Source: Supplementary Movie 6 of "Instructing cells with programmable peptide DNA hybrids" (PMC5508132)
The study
The authors attach bioactive peptides to alginate-coated glass through complementary DNA strands, so that a peptide can be displayed on or removed from the surface, and test how cultured cells respond. Here the cells are neural stem cells from newborn (P0) mouse spinal cord, which grow as clusters called neurospheres.

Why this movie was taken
It belongs to the basic description of neurospheres under constant display of one peptide. The surface presents IKVAV, a short peptide signal found in laminin-1; the label "IKVAV ON" means the peptide is displayed. Single panel, phase contrast, no fluorescent marker, 20x lens, Nikon BioStation at 37 °C and 5% CO2. The printed clock, read as h:min, runs from 02:00 to 25:12, matching the stated total of 23 h 12 min after plating. The caption gives one image every 6 min, but 175 frames over this span means about 8 min per frame. Scale bar 20 µm. The large cell cluster in the first frame is the neurosphere.

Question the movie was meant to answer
How do the shape and extent of a neurosphere, and the positions of its cells, behave over about a day on a surface displaying IKVAV?

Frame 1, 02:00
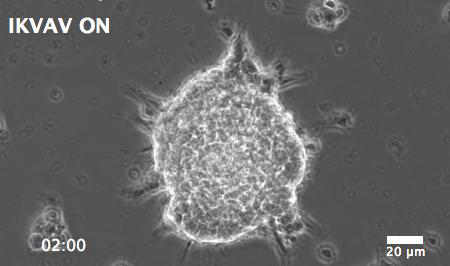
The neurosphere is a clonal or aggregated ball of spinal cord stem and progenitor cells, held together largely by cadherin junctions, as known from other work. Its behaviour on a surface depends on a contest: cell-cell adhesion and cortical tension keep the ball compact, while adhesion to the substrate lets edge cells pull outward, spread and migrate away. Alginate itself offers cells little to grip, so the displayed IKVAV is the intended foothold. In other systems this laminin sequence is sensed through β1 integrins and other laminin receptors, and it favours attachment and neurite outgrowth. The movie asks which side of the contest prevails over a day of constant display, although without a peptide-free comparison it cannot assign the outcome to IKVAV alone.

At 02:00 cohesion still dominates, but adhesion has begun. The cells remain packed in a mass roughly 80 by 100 µm, thick enough that individual bodies are hard to resolve, with a smooth, bright phase halo along much of its rim. Around that rim, cells already send out fine processes in several directions, and a few darker, flatter cells form a tapered projection at one pole, probably the first to gain traction. Small separate clusters lie nearby.

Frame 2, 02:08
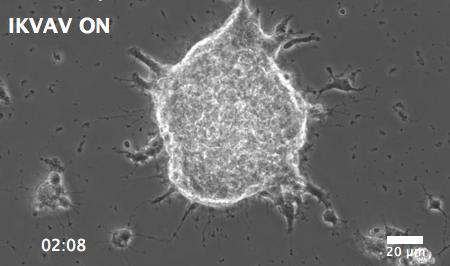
The neurosphere stays cohesive over these 8 minutes. Its bulk keeps nearly the same width and outline, and its apparent travel is not migration, because the isolated cells and small clusters shift with it as the field is repositioned. Focus now lies closer to the glass, so the sharper outgrowths cannot be read as sudden growth. Most match blurred structures already present at 02:00.

The clearer view strengthens the case for early adhesion. Edge cells reach onto the surface with dark, tapered extensions tens of micrometres long, some thick enough to be elongated cell bodies rather than the merely fine processes I described. Their straightness suggests anchored tips under actomyosin tension, though tension is not measured here. A lone cell beside the sphere is flat and multipolar, so cells can grip this surface without neighbours. Probably the basal and rim cells are engaging the substrate while cell-cell junctions still hold the rest together.

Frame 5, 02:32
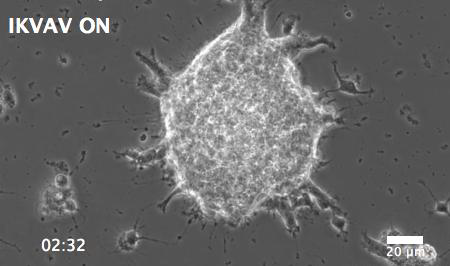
The neurosphere has begun to spread onto the surface as a coherent mass, so substrate adhesion is starting to win ground from cell-cell cohesion and tension. Relative to the isolated cells, which track the field's drift, its left edge barely moves, but the right edge advances about 5 µm and the lower edge about 8 µm. The lower front becomes irregular and loses much of its bright halo, which suggests a thinner, flatter margin, although a focus change may contribute.

The lower outgrowths' tips hardly move while the sphere closes on their bases, as if the tips were anchored and the cells behind were spreading toward them. Elsewhere, cells push farther out: one on the left and one near the upper pole each gain roughly 5 µm, and a dark pointed process emerges on the right. Probably actin-driven protrusion and new adhesions draw rim cells outward, with junctions keeping their neighbours attached. No cell clearly detaches.

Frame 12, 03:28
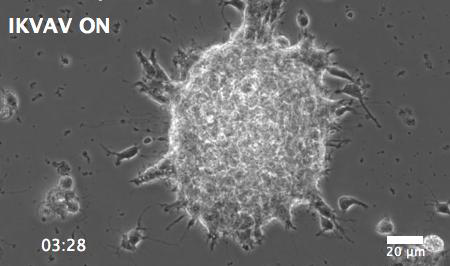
The neurosphere now both spreads as a sheet and starts to lose single cells, so cohesion is giving way locally while the mass holds. Spreading is lopsided: the lower margin advances roughly 13 µm and fills between its outgrowths, whose older tips stay put, and the bay on the upper right fills. The left edge hardly shifts, even retreating slightly. This fits cells behind anchored leaders moving down onto the glass, and rules out simple whole-sphere translation.

On the left, a forked outgrowth separates after about 03:04, and one cell leaves as a free spindle while its neighbour stays attached. By 03:28 a cell from the lower-right outgrowth has also come free. Probably their grip and contractile pull outcompeted junctions, though junctional loosening could precede it. On the right, a process from the sphere reaches the formerly lone cell by about 02:48; that cell then becomes bipolar as the advancing margin draws near. More cell outlines now appear within the mass, consistent with thinning, although focus also shifts.

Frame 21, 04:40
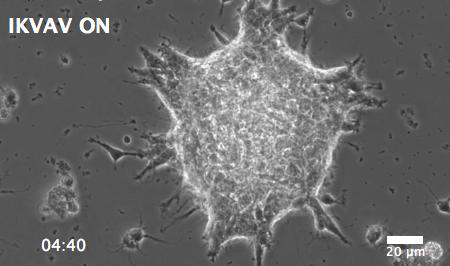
The neurosphere turns from a rounded mass into a star, as adhesion concentrates at a few corners and cohesive tension pulls in the margins between them. From about 03:52 the top edge flattens, then bows inward on both sides of the upper neck, retreating roughly 14 µm on the right and reopening the bay that had filled. Meanwhile the right corner advances, absorbing the formerly lone cell, the lower tips extend about 10 µm, and the mass fills in behind the upper-left leaders, whose tips move little.

Smooth concave edges between anchors suggest line tension, probably from actomyosin running cell to cell along the thick, bright rim; poor adhesion there would help it retract. Spreading therefore redistributes cells rather than only adding area.

The losses I described look reversible. The spindle on the left regains contact with the neighbouring outgrowth by 04:40, and the freed lower-right cell appears to return to the sphere's edge by 04:08, suggesting that junctions or contact guidance can recapture strays.

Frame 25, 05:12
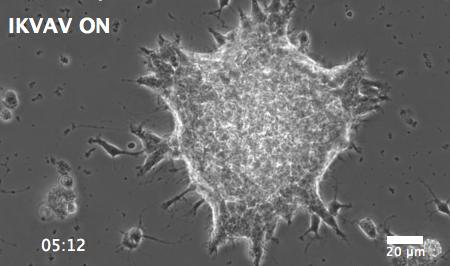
The neurosphere keeps its star shape but remodels each side separately, so grip and tension are settled locally. Between the lower outgrowths, the taut concave edge gives way after about 04:56: cells fill the bay, and the margin turns ragged and loses its halo. The right flank also moves out about 5 µm. On the left, the margin instead draws in about 4 µm and smooths, leaving the forked outgrowth on a narrower neck. This supports tension-bearing edges, which probably yield where rim cells gain new adhesions.

Single cells behave just as variably. Beside the lower-right outgrowth, a cell bulges out at 04:48 and by 05:12 has spread into a multipolar shape; its neighbour across the outgrowth shifts about 5 µm outward. At the upper neck, an elongated cell instead rounds up by 04:56 and settles closer to the bay's edge, probably after losing grip; rounding before division is possible, but no division is seen.

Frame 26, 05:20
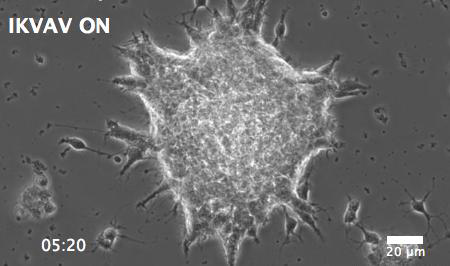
The neurosphere holds its star shape while individual rim cells change their grip, some losing it and others gaining it. The field was repositioned here and the outline changes about three times as much as in a typical step, so more than the printed 8 minutes may have passed and the pace of these changes is uncertain. Judged against the surrounding stationary cells, the left margin and the lower anchors barely move. On the right, the projecting corner that had been a continuous fan splits into two narrow prongs: their tips stay out while the web between them draws back. Just below, the flank advances about 5 µm. This fits tension pulling in poorly attached cells between firm anchors, with new protrusion next door, though neither force nor adhesion is measured.

The rounded cell near the upper neck has become a single long spindle again, which favours my earlier reading of temporary loss of grip over division. Beside the lower-right outgrowth, the cell that had shifted outward has narrowed and now lies along the sphere's edge, another apparent recapture, while the multipolar cell on the other side stays spread. The left spindle instead shifts about 3 µm outward and draws out a thinner trailing process, so its contact with the outgrowth is probably being strained.

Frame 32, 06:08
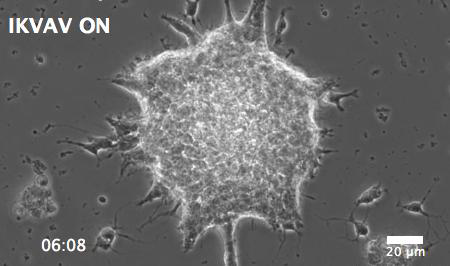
Corner anchors now fail one by one, and tension reshapes the star into a blunter polygon; cohesion regains ground without peeling the neurosphere off. The upper-left corner narrows to a horn by 05:36, loses its hold by 05:44 and collapses into a rounded bulge, then flattens into the margin. The rim there has retreated roughly 14 µm, leaving short fibres outside it, probably retraction fibres still stuck to the glass. This supports tension-bearing edges: when a corner slips, the concave edges beside it straighten.

The right side draws in about 6 to 8 µm as its two prongs give way to one branched cell, while the left margin advances several micrometres, so the mass shifts toward the better-held side. Below, ragged cells pull up into smooth arches beside a persistent stalk, and the cell along the lower-right edge is absorbed. The left spindle moves back into its outgrowth by about 06:00, so the straining I inferred did not lead to escape.

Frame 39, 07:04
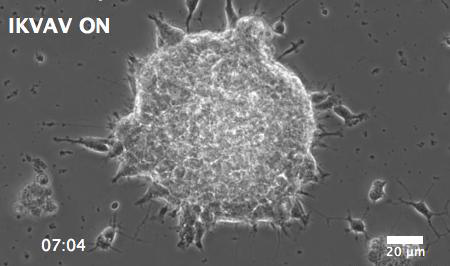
The neurosphere continues to lose its long anchors and rounds up, while cells on other sides spread, so the mass reshapes without clearly peeling off. The lower stalk, which I called persistent, vanishes between 06:16 and 06:24. At least 25 µm of it disappears in about 8 minutes, leaving a bump on the margin, which suggests release and contractile recoil rather than crawling. With that point pull gone, the paired arches merge into one shallow curve and are nearly straight by 07:04.

The upper neck gives way more slowly: its cells round up from about 06:32 and are drawn into a knob on the rim. The pointed left corner bulges briefly near 06:48, then flattens about 14 µm inward. Just below it, cells advance by a similar distance, and the lower-right flank fills out. Probably cohesive tension reclaims failed corners while new adhesions form between them. The forked left outgrowth persists as an elongated spindle, so some single cells still hold.

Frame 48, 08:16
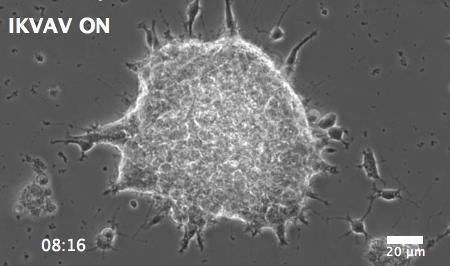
The neurosphere now polarises its own balance: tension smooths the upper-right side while renewed grip draws the left back into corners, so the rounding I described was only partial. The knob left by the failed upper neck persists to about 07:36, then sinks into the rim by 07:52, some 11 µm inward. It leaves a taut, bright arc from the remaining upper process to the right flank, consistent with cohesion reabsorbing weakly attached cells. Just outside, one cell still extends about 9 µm outward as a spindle.

On the left, the outgrowth's cell briefly rounds near 07:20 with only a thin link, then elongates; by 08:16 a stout bridge joins it to a cone of margin. The corner below it reaches several micrometres outward, with a concave edge between, probably new adhesions loading the rim. Cells on the right become compact, but no division is resolved.

Nearby lone cells migrate up to roughly 20 µm and touch, showing that motility here does not require the sphere.

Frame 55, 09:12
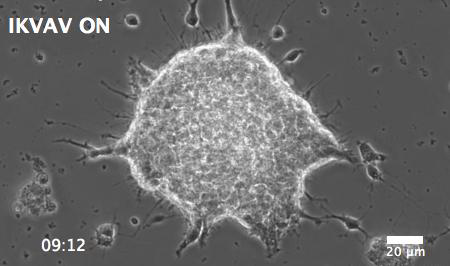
The neurosphere trades anchors again, giving up two corners on the left while building a strong one on the right, so its mass leans toward the new hold. The upper-left margin draws in about 10 µm, mostly by 08:40, leaving straight fibres outside that are probably retraction fibres; a cell by the upper rim stays out as the margin withdraws. The lower-left corner narrows but still holds at 08:56, then collapses by 09:04 into a rounded, bulging margin well inside its former tip, so the renewed grip I inferred there was brief. Short fibres left outside it suggest release followed by recoil. The forked outgrowth survives on a narrower neck.

On the right, compact rim cells join a cone that advances nearly 20 µm, reaching the lone cells by about 09:04. A second lone cell has meanwhile migrated up to the first. The smooth bay below the cone suggests tension between anchors. Lower down, another lone cell elongates in line with a process from the sphere, apparently making contact. Probably contact helps guide and stabilise these links, but chance meeting is possible.

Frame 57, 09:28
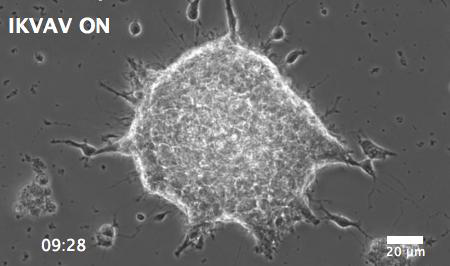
The neurosphere continues to lean toward its right-hand hold, gaining ground between those contacts while the left gives way. The lower-left margin draws in about 4 to 5 µm and straightens, whereas the inner edge of the right bay moves out by a similar amount. The upper shoulder flattens and the margin rises to a point at the upper process, as expected if that process still bears load.

The right cone now appears continuous with the nearer lone cell, whose body lies in line with its tip, while the other lone cell spreads outward. This strengthens the case for linkage, though phase contrast cannot show whether junctions have formed. Lower down, a rim cell thickens and the lone spindle's body shifts about 5 µm toward the sphere, but their tips look offset, so the contact I inferred there is uncertain. The left fork loses its short lower branch and becomes one bent cell on a thin link, probably retracting weak adhesions while keeping its longest.

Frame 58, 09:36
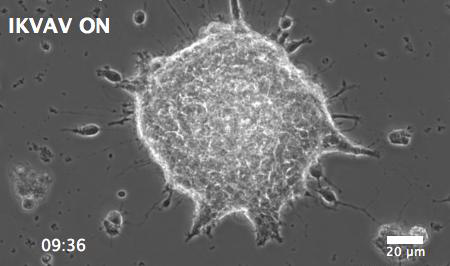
The neurosphere's contest is now settled at individual links, some breaking and others tightening, while the bulk holds its place relative to the surrounding debris. On the left, the thin link finally fails: the long-lived outgrowth cell is free and compact, its body about 5 µm farther out, and the margin behind it is smooth. Probably contraction toward the anchored front outlasted a weak rear junction. Just above, a cell body appears along a slender process, still tethered.

On the right, the cone and nearer lone cell form one continuous spike, supporting their linkage, while the other lone cell separates and becomes compact. Below, the lone spindle's body moves roughly 13 µm to the rim, its far tip still fixed, so contact now looks likely. Nearby, the broad lower-right skirt draws in about 12 µm, leaving a ragged leg. The field was repositioned at this step and the outline changes over four times as much as in a typical one, so unrecorded time may lie between the two frames. Release and contraction would explain these shifts, but slower crawling over a longer interval could too.

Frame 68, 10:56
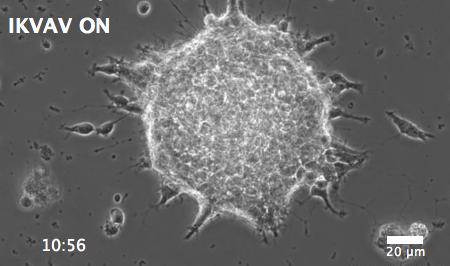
Rim cells now renew their outgrowth at many points, often along routes already marked by fine processes, so the neurosphere gains footholds without giving up its mass. On the left, a rim cell crawls out from about 10:00 to 10:16 and reaches the recently freed cell by about 10:40, so that escape ends in a two-cell chain; contact guidance is probable, but chance is possible. Just above, the tethered cell holds its ground while the margin fills in behind it, whereas the edge between draws in about 5 µm.

On the right, cell bodies occupy sites of earlier thin processes, and an upper spindle's tip advances about 12 µm. The single spike loses roughly 5 µm at its tip but becomes a multicellular fan as the bay below fills and the lower spindle joins the rim. Individual cells there suggest local loosening or thinning. The compact lone cell respreads into a spindle by 10:16, showing renewed grip without the sphere. Below, a ragged leg tightens into a stalk beside a smooth arch, so tension probably persists between anchors.

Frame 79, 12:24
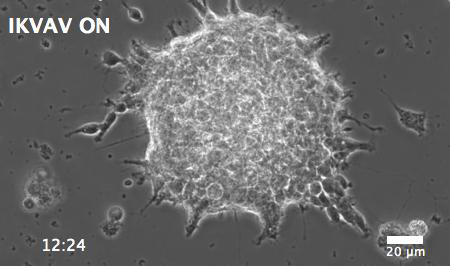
Spreading now gains on cohesion along the lower and right flanks, and the neurosphere advances there as a collective rather than through isolated escapes. At the lower right, rim cells elongate and line up into a compact multicellular stream whose tip gains roughly 17 µm, mostly after 11:36. This gradual gain looks like crawling, unlike the sudden recoils seen earlier. Leaders may offer followers a route, with junctions keeping them together.

Cells fill the bay behind that stream, while the lower-left margin moves out about 10 µm, mostly after 11:52, and the right margin overtakes its spindles. More cell outlines appear near these edges, supporting local thinning, although focus may contribute. The arch between the lower stalks persists, so tension probably still dominates there.

On the left, the two-cell chain parts by about 11:28, then reconnects around 12:08 and links to the rim, so its contacts are reversible. The upper-left leader instead retracts into a compact body. The lone cell on the right broadens, keeping one long process, but barely travels.

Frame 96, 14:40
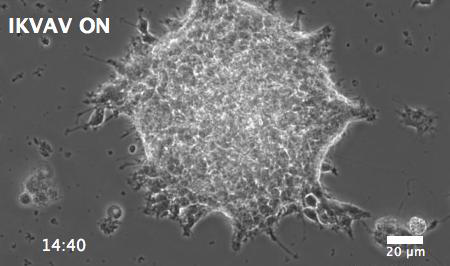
The neurosphere returns to a star shape: cells advance collectively on the left, below and at the top, while tension carves bays between the right-hand anchors. On the left, rim cells pour out by 13:28 into a multicellular fan that engulfs the two-cell chain. Its leading tip barely moves, so followers probably fill in behind an anchored leader. Lower-left cells spread by 14:40 into a ragged apron, and the top grows past the field edge.

On the right, the flank retreats roughly 14 µm, mostly by 13:28, leaving a smooth, bright arc between two corners, so the broad gain I described there was partly temporary. The lower-right stream thins until its leader reaches the nearby cluster by 13:12, then parts from it by 13:36. The separation does not last: by 14:24 the leader has moved back to touch the stream, and by 14:40 it forms part of a widened fan. Its pull probably outlasted a junction, and renewed contact let the group recapture it.

The upper-left lone cell rounds, then apparently rejoins the rim. The right-hand lone cell becomes faint and spiky, either flattening or deteriorating.

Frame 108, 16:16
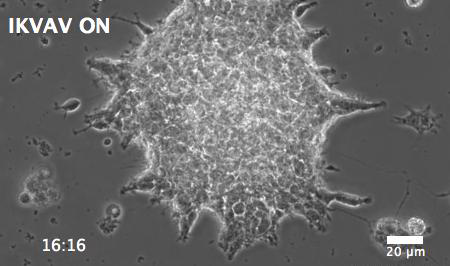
The neurosphere's broad fans sharpen into separate, tapered anchors around much of its rim, while its lower cells keep spreading as a sheet. On the right, the corner narrows into a spike whose tip gains about 5 µm, and the lower-right fan resolves into one elongated leader beside a multicellular lobe. The flank above, smooth near 15:12, then sprouts several short spindles. Probably a few well-gripped cells hold their positions while tension draws weaker neighbours back into the arcs between them.

On the left, the fan splits into two main spikes; a spindle stretches from between them by 15:28, keeps a thin link at 16:00, then is free and compact by 16:16, so the fan's recapture was temporary. The ragged lower-left apron also condenses into points. Below, the lobe advances about 7 µm and widens with resolvable cell outlines, favouring local thinning.

The right-hand lone cell again extends distinct processes, making the deterioration I considered less likely.

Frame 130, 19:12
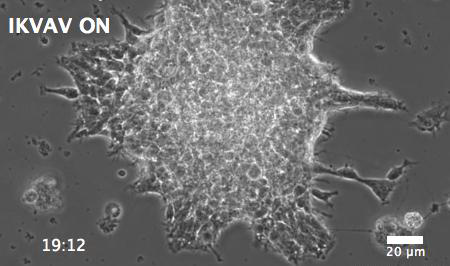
The neurosphere again favours collective spreading, as followers fill the gaps between anchored spikes on the left and below. The freed left cell elongates and regains contact by about 17:12; behind it, cells pour into the bay between the two spikes, mostly after 18:16, making one broad fan. The bay fills by over 20 µm, with many separate cell outlines that suggest thinning. So the escape I described was again reversible, and this leader now protrudes from the fan.

At the lower right, the elongated leader breaks away within one 8-minute step and is compact and round by 16:24, as if its rear let go and the cell recoiled toward its front. About 50 minutes later, at 17:12, two abutting bodies lie in its place and then move apart. This makes division likely, though two overlapping cells remain possible. A process from the rim reaches one of them by about 17:20, and by 17:44 the pair is linked into a chain with the sphere.

The right spike gains about 12 µm and thickens, while the flank above loses its short spindles and smooths into an arc. The central lower lobe withdraws, a bay opening there by 19:12 between two spreading lobes, so tension probably still carves weakly held stretches.

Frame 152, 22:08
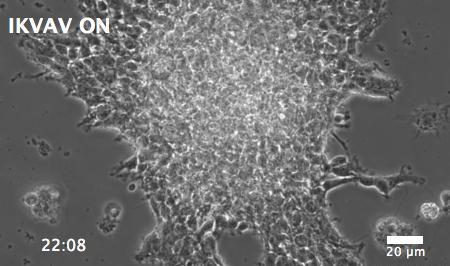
Collective spreading now clearly outpaces cohesion, and the neurosphere widens on almost every visible side as followers catch up with their anchors. The upper-left fan swallows its protruding leader by about 20:08, then gains roughly 20 µm, mostly after 20:40. In the upper-right bay the margin advances about 25 µm, steadily after 20:08, which fits crawling better than recoil. The right spike's tip draws back about 4 µm but its base broadens into a multicellular cone. Many separate cell outlines fill these margins around a still dense core, so thinning probably supplies much of the area, though proliferation could contribute.

Tension probably still holds locally: the lower bay's smooth roof scarcely advances while the lobes beside it extend past the field edge.

At the lower right, the pair parts by 19:44. One cell stays compact, extends outward on a long trailing process by 21:36, and by 22:08 is apparently back near the rim, although its identity is uncertain. The right-hand lone cell fades again with radiating spikes, so deterioration remains possible.

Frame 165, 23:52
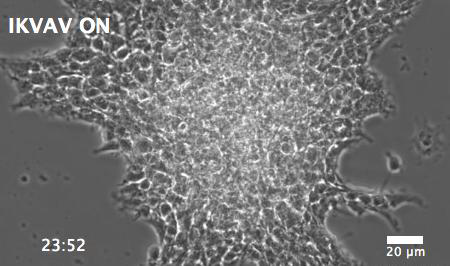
The neurosphere keeps spreading and now closes gaps between its anchors, becoming a broader, thinner sheet. Relative to its surroundings, the left fan's lower side gains over 25 µm, mostly by 23:04, while the corner below draws back about 8 µm. Cells fill roughly 15 µm of the upper-right bay although the right spike's tip barely moves, again suggesting followers behind a held leader. The lower bay narrows to a cleft by 23:04, so the tension I inferred there was only temporary. Outlines now reach farther into the core, supporting thinning, though focus may contribute.

The lower-right stream keeps its tip and grows a downward branch by 23:04. On its upper side, a cell bulges, elongates by 23:44, and by 23:52 has its body clear on a thin trailing process, apparently still tethered.

Nearby rounded clusters vanish between 23:44 and 23:52 as the field shifts, probably dislodged by a disturbance, such as a medium change, that the spread neurosphere withstands. The outline also changes more than usual at this step, so extra unrecorded time is possible. The right-hand lone cell also stays, so it remains attached whatever its health.

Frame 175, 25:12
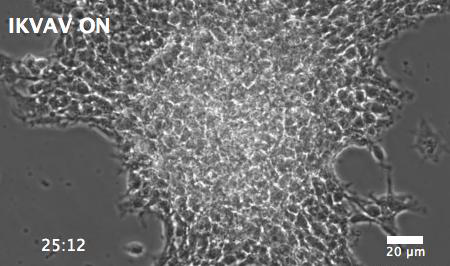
Spreading still outpaces cohesion at the close, although individual footholds keep turning over. Cells fill about 15 µm of the upper-left notch and advance along the upper right, where the former right spike has become a broad cone reaching about 8 µm farther. On the left flank, a small pointed anchor is lost by about 24:32, leaving a smooth arc, consistent with tension pulling in a released stretch.

The tethered cell on the right crosses to the sphere's upper rim between 24:32 and 24:48, and its trailing process now bridges the bay. Below on the left, a rim cell elongates outward from 24:32 and is free and compact by 25:12. One left-fan cell is round and bright at 24:56 and elongated, apparently two-lobed, by 25:04, which favours division over loss of grip, although two daughters are not clearly resolved.

Over the day, the compact ball became a star-shaped sheet extending beyond the field, around a core that stays dense. Most escapes that could be followed were recaptured, so spreading was largely collective. This movie alone cannot assign the spreading to IKVAV. In the study's recordings after IKVAV removal, spread neurospheres slowly draw in, which supports a role for the peptide.

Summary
A neurosphere's shape reflects a contest between cell-cell adhesion with cortical tension, which keep it compact, and substrate adhesion, which lets edge cells spread. At 02:00 cohesion dominated: the mass was about 80 by 100 µm, with short outgrowths. By 05:12 it had spread into a star covering about 40% more area, with concave margins between anchored corners, probably drawn in by actomyosin. From 05:36 to about 09:30 many corners slipped and the left and upper margins recoiled, giving the blunter form seen at 09:12, while new holds formed on the right. The covered area fell only about 10%, so the mass reshaped more than it withdrew.

Outgrowth resumed by 10:56. Collective advance was clear along the lower and right flanks by 12:24, and a broad star had returned by 14:40. Fans then sharpened into spikes by 16:16, and followers filled the gaps between many of them by 19:12. After about 20:00 spreading outpaced cohesion on most visible sides. By 25:12 the neurosphere was a lobed sheet with many resolvable cells at its margins, reaching beyond the field around a denser core.

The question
Partly answered. On IKVAV this neurosphere changed from a compact ball (02:00) to a star (05:12), became blunter (09:12), then became a broad, multicellular sheet spanning the whole 250 µm field (25:12). Its covered area rose from about 10,000 to at least 25,000 µm². Its cells moved outward mainly as connected fans and streams; single cells left, but most that could be followed rejoined. The core stayed crowded, so the ball flattened without dispersing completely.

Shape is clear throughout. Extent is a minimum: an upper outgrowth leaves the field from about 02:32, and much of the upper mass from about 14:00. Three steps where the field was repositioned (after 05:12, 09:28 and 23:44) show unusually large changes, so speeds across them are unsafe. Positions inside the core cannot be tracked without labels.

One neurosphere cannot show that IKVAV caused the spreading. The study's other movies help: after IKVAV removal, two spread neurospheres shrank over about 34 h, from about 50% to 16% and from 79% to 51% of the field. On whole laminin, cells streamed out radially, without the star of anchors and taut arcs seen here. A neurosphere plated without peptide is still needed.

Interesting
1. Spreading was stepwise: gain to 05:12, a stall to about 11:00, a rise to 13:44, little change in the visible area to about 17:00, then a sustained gain. Cells may deposit their own matrix, or adapt their receptors, until grip outlasts tension. The timing is clear in this neurosphere, apart from what lay outside the field; the cause is a guess. After IKVAV removal one neurosphere kept its area for about 14 h of recording before shrinking, as cell-made matrix might allow, though slow peptide loss could too. Stain for laminin and fibronectin over time, and compare early with late removal.

2. Smooth concave arcs spanned anchored corners and often straightened when a corner failed (05:36 to 07:04). This suggests a supracellular tension cable at the rim; in other cell systems actin cables assemble at concave edges while cells crawl at convex ones (PMC10482382). I am moderately confident of tension, less so of a cable. Image myosin and actin, cut the arcs by laser, or apply blebbistatin.

3. Escaped cells were often recaptured: the left outgrowth cell freed at 09:36 was reached by about 10:40, the two-cell chain was engulfed by 13:28, and a lower-right leader that parted by 13:36 was back in the fan by 14:40. Another leader broke free by 16:24, probably divided by 17:12, and was linked back by 17:44. Processes may guide followers, or cells may simply meet by chance. Recapture is fairly certain, its mechanism is not. Track sparsely labelled nuclei, compare with random-walk models, and block N-cadherin.

